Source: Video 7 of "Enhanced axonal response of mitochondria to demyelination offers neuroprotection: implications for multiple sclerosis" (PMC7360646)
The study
The authors use mouse cerebellar slices, cultured neurons, mice and human autopsy tissue to ask how neuronal mitochondria behave when axons lose their myelin.

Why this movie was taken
It is one of a set comparing myelinated axons (Videos 1-5) with demyelinated axons (Videos 6-10). The caption gives only a file number; by file order this should be a demyelinated axon, but that is not certain. It shows the proximal axon of one Purkinje cell in a live cerebellar slice from mouse pups, imaged directly after 17 h in lysolecithin, which strips myelin. Mitochondria carry mEOS2, which is green until a 405 nm laser turns it red. Mitochondria in the most proximal 50 µm were converted just before filming; red marks mitochondria already there, green marks unconverted ones. The cell body should be to the left. One panel, a confocal stack every minute for 20 min; the imaged segment is about 85 µm long. No scale bar or clock is printed.

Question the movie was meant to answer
Do mitochondria enter or move along this axon segment, and if so in which direction and how fast?

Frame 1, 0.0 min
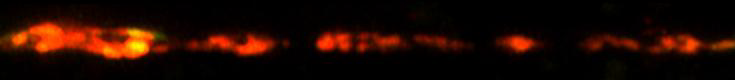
This is the proximal axon of a Purkinje cell, the stretch that leaves the cell body and supplies the rest of the axon. Its mitochondria make ATP for the pumps that restore ion gradients after firing. In neurons generally, kinesin carries mitochondria outward along microtubules and dynein carries them back, while many stay anchored. Losing myelin exposes more membrane and probably raises ATP demand, so the experiment asks whether the cell body sends more mitochondria into the axon. Photoconverting mEOS2 marks the residents, so an unconverted mitochondrion coming from the cell-body side would stand out as an arrival.

At the start, residents dominate: almost every mitochondrion carries converted mEOS2. They are crowded into a broad, looping mass in the thicker axon near the cell body, then form thinner clusters separated by nearly empty stretches. Converted signal runs along nearly the whole segment, farther than the nominal 50 µm, so conversion may have spread or the scale is approximate.

A patch at the distal end of the proximal mass, shown in the close-up, has both forms of mEOS2, as does the far distal tip. These could be incompletely converted residents, unconverted mitochondria overlapping them, or fused organelles sharing matrix protein. One frame cannot show movement or confirm demyelination.

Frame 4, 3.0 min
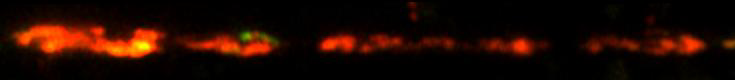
An unconverted mitochondrion is travelling away from the cell body, assuming the cell body lies at the proximal end. It leaves the thick proximal mass, crosses the sparse gap, and by 3 min lies alongside the distal part of the next resident cluster. Its front advances roughly 13 µm, averaging about 4 µm/min, with the largest step between 1 and 2 min. That uneven but directed progress fits kinesin-driven transport along microtubules with slower spells, rather than diffusion. It was already in the segment at the start, so its entry from the cell body is inferred.

It is not quite alone. A smaller unconverted body appears on the other side of the axon at the proximal end of the second cluster at 2 min and, if it is the same organelle, lies about 3 µm farther out at 3 min. It may be a separate follower or a piece of the first.

The departure clarifies the earlier mixed patch: the upper part lost its unconverted signal within a minute, so that was probably overlap, while the lower part stayed, as expected of incompletely converted or fused residents.

Most residents hold position, probably anchored. Farther out, a small converted mitochondrion appears to shift a few µm distally to join the next cluster, so some residents also move outward.

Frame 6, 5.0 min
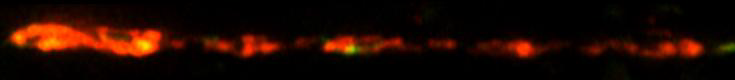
The unconverted mitochondrion pauses and then makes a fast run outward, so its transport is stop-and-go. From 3 to 4 min it stays beside the second resident cluster while its elongated profile contracts to a compact spot, perhaps by shortening or reorienting; a faint unconverted wisp lies just ahead of it. By 5 min the spot has gone from there, and similar signal lies in the third cluster about 12 µm farther out. If this is the same organelle, it covered roughly 0.2 µm/s, probably kinesin pulling after a brief tether or stall. Fainter unconverted signal also lies at the proximal end of the third cluster and trails past the bright spot, so more than one mitochondrion may have made the crossing.

Faint unconverted signal remains at the proximal end of the second cluster, a follower or a fragment left behind. Beside it, a small converted mitochondrion separates from that cluster and shifts about 1 µm back toward the mass, a short inward step rather than a run.

The residents loosen elsewhere too, with faint converted pieces in the gap beyond the second cluster. The thick mass keeps its stationary mixed patch, while mixed signal nearer the cell body strengthens abruptly at 5 min, by arrival or by rearrangement. At the distal edge, the converted signal that accompanied the unconverted mitochondrion has gone by 4 min, so that mixture was at least partly overlap.

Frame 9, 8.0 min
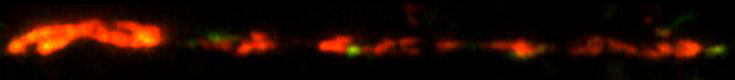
Unconverted mitochondria are now moving outward one after another, each with its own timing. The bright one that reached the third resident cluster has stalled, staying within about 1 µm for three minutes, so it has probably been tethered or lost its motor drive. A fainter one lies beyond it at 6 min, reaches the proximal side of the fourth cluster at 7 min and overlaps its bright resident by 8 min. That is roughly 8 µm then 4 µm per minute, slowing on approach. It may be one of the faint bodies seen around the bright one at 5 min. The axon still carries traffic past a parked mitochondrion.

Another faint unconverted mitochondrion appears just beyond the proximal mass at 6 min, barely advances by 7 min, then reaches the second cluster. It could be a new arrival, or the faint one seen there at 5 min having backed up about 4 µm and returned.

Most residents hold their places, although the proximal mass rearranges into an arch by 8 min and its distal mixed patch dims. Near the cell body, by contrast, the mixed signal that appeared at 5 min persists and grows, which would fit unconverted mitochondria entering the mass but also residents piling up as it folds. The distal unconverted mitochondrion edges inward only 1–2 µm, so sustained retrograde transport remains unproven.

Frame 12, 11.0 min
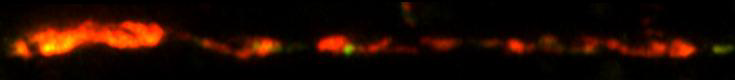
Outward delivery continues in short relays: travelling mitochondria reach a resident cluster, slow, then move past it. The faint unconverted follower creeps less than 1 µm along the second cluster by 9 min, jumps about 4–5 µm to its distal side by 10 min, and by 11 min faint unconverted signal extends into the gap beyond. Farther out, unconverted signal leaves the bright resident of the fourth cluster and spreads several µm distally, so its overlap there was probably a pause rather than fusion. Intermittent kinesin drive, or repeated tethering, would explain both.

The brightest traveller stays parked in the third cluster, now for six minutes, so it may be joining the stationary pool.

Near the cell body, unconverted signal strengthens at the proximal edge and within the mass. New mitochondria may be entering, but rearranging mixed residents could look similar. The distal unconverted mitochondrion shifts back outward by about 1 µm and stays, so its earlier inward drift was probably local jitter, not retrograde transport.

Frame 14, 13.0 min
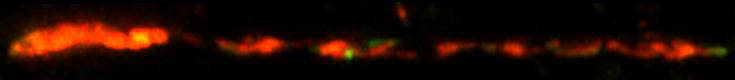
The axon keeps passing mitochondria outward around one that has parked. The unconverted follower leaves the second resident cluster, which loses its mixed signal. By 12 min it is probably the compact body at the proximal edge of the third cluster, with faint signal trailing along the residents. By 13 min an elongated unconverted mitochondrion lies past the parked one, on the opposite side of the axon. If it is the same organelle, it ran about 8 µm in a minute, or 0.14 µm/s, so the stall is specific to the parked mitochondrion and the track is not blocked. Its change from spot to rod could be reorientation or stretching under motor pull.

More unconverted signal appears at the proximal end of the second cluster, possibly another follower. Within the proximal mass, the mixed patch fades near the cell body as one brightens distally; transit or rearrangement could explain this. Some residents beyond the third cluster creep outward about 2 µm. The distal mitochondrion again shifts inward only about 1 µm, still within its earlier jitter.

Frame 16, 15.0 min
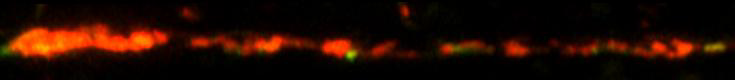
The axon carries its unconverted traveller well past the parked mitochondrion. The rod leaves the third cluster, crosses the bare gap by 14 min and lies along the fourth cluster's residents by 15 min, covering about 4 then 6 µm (0.07-0.1 µm/s). Such sustained outward movement favours kinesin transport, and the track beyond the stall is clearly usable. The parked mitochondrion, now still for ten minutes, is probably anchored.

Unconverted signal also appears just proximal to the thick mass at 14 min and persists, touching it by 15 min. This is the clearest candidate yet for a mitochondrion arriving from the cell-body side, though it has not yet passed through the residents.

Residents are joining the outward flow: a faint converted mitochondrion beyond the mass becomes a compact body about 2 µm nearer the second cluster. The distal mitochondrion stays put but gains converted signal, through overlap or perhaps fusion with a resident. No sustained retrograde run is evident.

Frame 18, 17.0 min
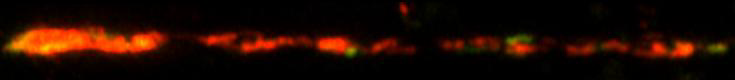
The axon's leading unconverted traveller is still heading outward but slowing as it nears another resident, repeating the run-and-pause pattern. Its centre advances about 4 µm to 16 min, when it slants across the proximal side of the fourth cluster's bright resident, then about 2 µm to lie alongside it at 17 min, shorter and more compact. It stays distinguishable beside that resident, so passing or docking is likelier than fusion. Faint unconverted signal remains behind it, either a second mitochondrion or a piece left behind.

Near the cell body, the unconverted signal now overlaps the proximal residents, giving a mixed edge by 16 min that persists. At 17 min a faint unconverted strand also lies along the margin of the distal half of the mass. Together these would fit mitochondria entering and passing alongside the residents, but the two are not connected by a tracked organelle.

The second cluster loses its unconverted signal, but no departing organelle can be traced. At the distal tip, the converted signal that had joined the unconverted mitochondrion is already fading, which favours a resident overlapping it over matrix mixing. The parked mitochondrion has now held position for about 12 minutes, and most residents barely move, so brief arrest and long anchoring coexist. No retrograde run appears.

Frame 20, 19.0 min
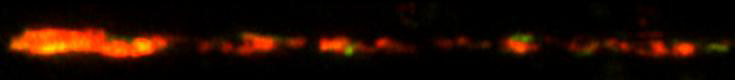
The axon sends another unconverted mitochondrion outward, while a faint one apparently overtakes the leader. By 18 min, elongated unconverted signal, partly mixed, lines the second cluster, which had none a minute earlier. It probably crossed the gap from the proximal mass between frames; the run itself was not captured. By 19 min what remains there is fainter and broken into two pieces, its trailing end about 4 µm and its front about 2 µm farther out. New faint unconverted signal lies over the third cluster at the same time, so part of it may already have run on.

The leading traveller stalls beside the fourth cluster's resident. The faint signal behind it was probably a second mitochondrion: similar signal lies under that resident at 18 min and about 7 µm farther out at 19 min, suggesting roughly 0.1 µm/s. Converted mitochondria just proximal also move outward to join the resident.

Unconverted signal at the proximal edge fades by 19 min, while a clear unconverted strand lies along the margin of the distal half of the mass. That is the best hint so far of transit past the residents, though entry is still not tracked. The distal mitochondrion's extra converted signal has gone, so it was probably overlap. The parked mitochondrion holds for a fourteenth minute, and no sustained retrograde run appears.

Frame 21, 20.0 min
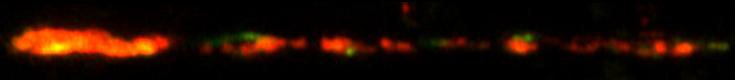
The axon is still sending unconverted mitochondria outward as the recording ends. In the second cluster, the unconverted signal, which had faded a minute earlier, is bright again and trails several µm back toward the mass, while the strand along the margin of the mass has gone. A new follower leaving the mass and crossing about 10 µm of axon would explain both, although the organelle already there could have stretched or shifted back. Faint unconverted signal also appears in the gap beyond the third cluster, just as the faint signal over that cluster disappears. An outward run of about 12 µm, or 0.2 µm/s, is the likeliest reading, but a single appearance cannot exclude inward movement. The faint overtaker is no longer distinct beyond the fourth cluster, so its path is lost.

The leader remains stalled beside the fourth cluster's resident, and the parked mitochondrion holds for a fifteenth minute, probably anchored.

Over 20 minutes, mitochondria moved mainly away from the presumed cell body, at roughly 0.07–0.2 µm/s during runs between pauses, while most residents stayed put. No sustained retrograde run was established. Entry from the cell body remains inferred, and this movie alone cannot show that demyelination caused the traffic.

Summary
The Purkinje cell supplies its axon with mitochondria, some moving and some anchored. In this proximal axon, converted residents formed a thick mass near the presumed cell body and separate clusters farther out, and most stayed in place for 20 minutes. Unconverted mitochondria moved outward past them in runs and pauses, as expected of intermittent kinesin transport along microtubules. The first left the mass at 0–3 min, paused beside the second cluster, and probably reached the third by 5 min, where it stayed parked to the end. Others followed. A faint one ran from beyond the third cluster to the fourth at 6–8 min. Another probably passed the parked mitochondrion at 12–13 min, crossed to the fourth cluster by 15 min and stalled beside its resident at 17–20 min. More appeared along the second cluster at 18 and 20 min. Some residents also shifted by a few µm, mostly outward. This traffic could redistribute ATP supply along an axon with raised demand, but neither ATP nor myelin was measured here.

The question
Partly answered. Mitochondria clearly move along this segment, mainly away from the presumed cell body. Runs averaged about 0.07–0.2 µm/s between frames, below the 0.3 µm/s average track speed in resting mouse nerve in vivo [PMC3876979]. These are probably underestimates, because one-minute sampling hides brief pauses, and they depend on the approximate scale and on matching organelles between frames. The best evidence is 0–5 min for the first traveller and 13–17 min for the later one, which advanced about 16 µm. No sustained retrograde run was established; inward shifts were at most a few µm, and faint or converted organelles could have been missed. Entry is suggested but not proven: unconverted signal reached the proximal edge at 14–18 min, and a faint strand lay along the margin of the mass at 17 and 19 min, but no single organelle was followed through. The movie cannot attribute this traffic to demyelination. Another video of the set, myelinated by file order, also shows unconverted mitochondria entering and spreading along most of its segment within 20 min, so a comparison needs many axons.

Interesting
First, one mitochondrion parked for about 15 minutes while another apparently passed it. This suggests arrest specific to that organelle rather than a blocked track. Syntaphilin, which anchors axonal mitochondria to microtubules [PMC4930613], is a candidate. I am confident of the stop but not its cause. Syntaphilin knockdown, with microtubules labelled, would test it.

Second, travellers often slowed beside resident clusters. Clusters may mark sites of high calcium or energy demand that halt transport, or simply crowd the axon. Confidence is moderate, with few events. Faster imaging with calcium or ATP sensors, and comparing stops with randomised cluster positions, would separate these.

Third, travellers stayed distinguishable beside residents for minutes, and the distal unconverted mitochondrion gained converted signal at 14 min but lost it again by 19 min, as expected of overlap rather than lasting matrix mixing. In fly axons, stationary mitochondria regularly fuse with passing ones [PMC4705540], so fusion may be infrequent here or too partial to see. Confidence is low, because projection hides true contact. Converting single mitochondria and following matrix exchange at higher resolution, with and without mitofusin 2, would test this.

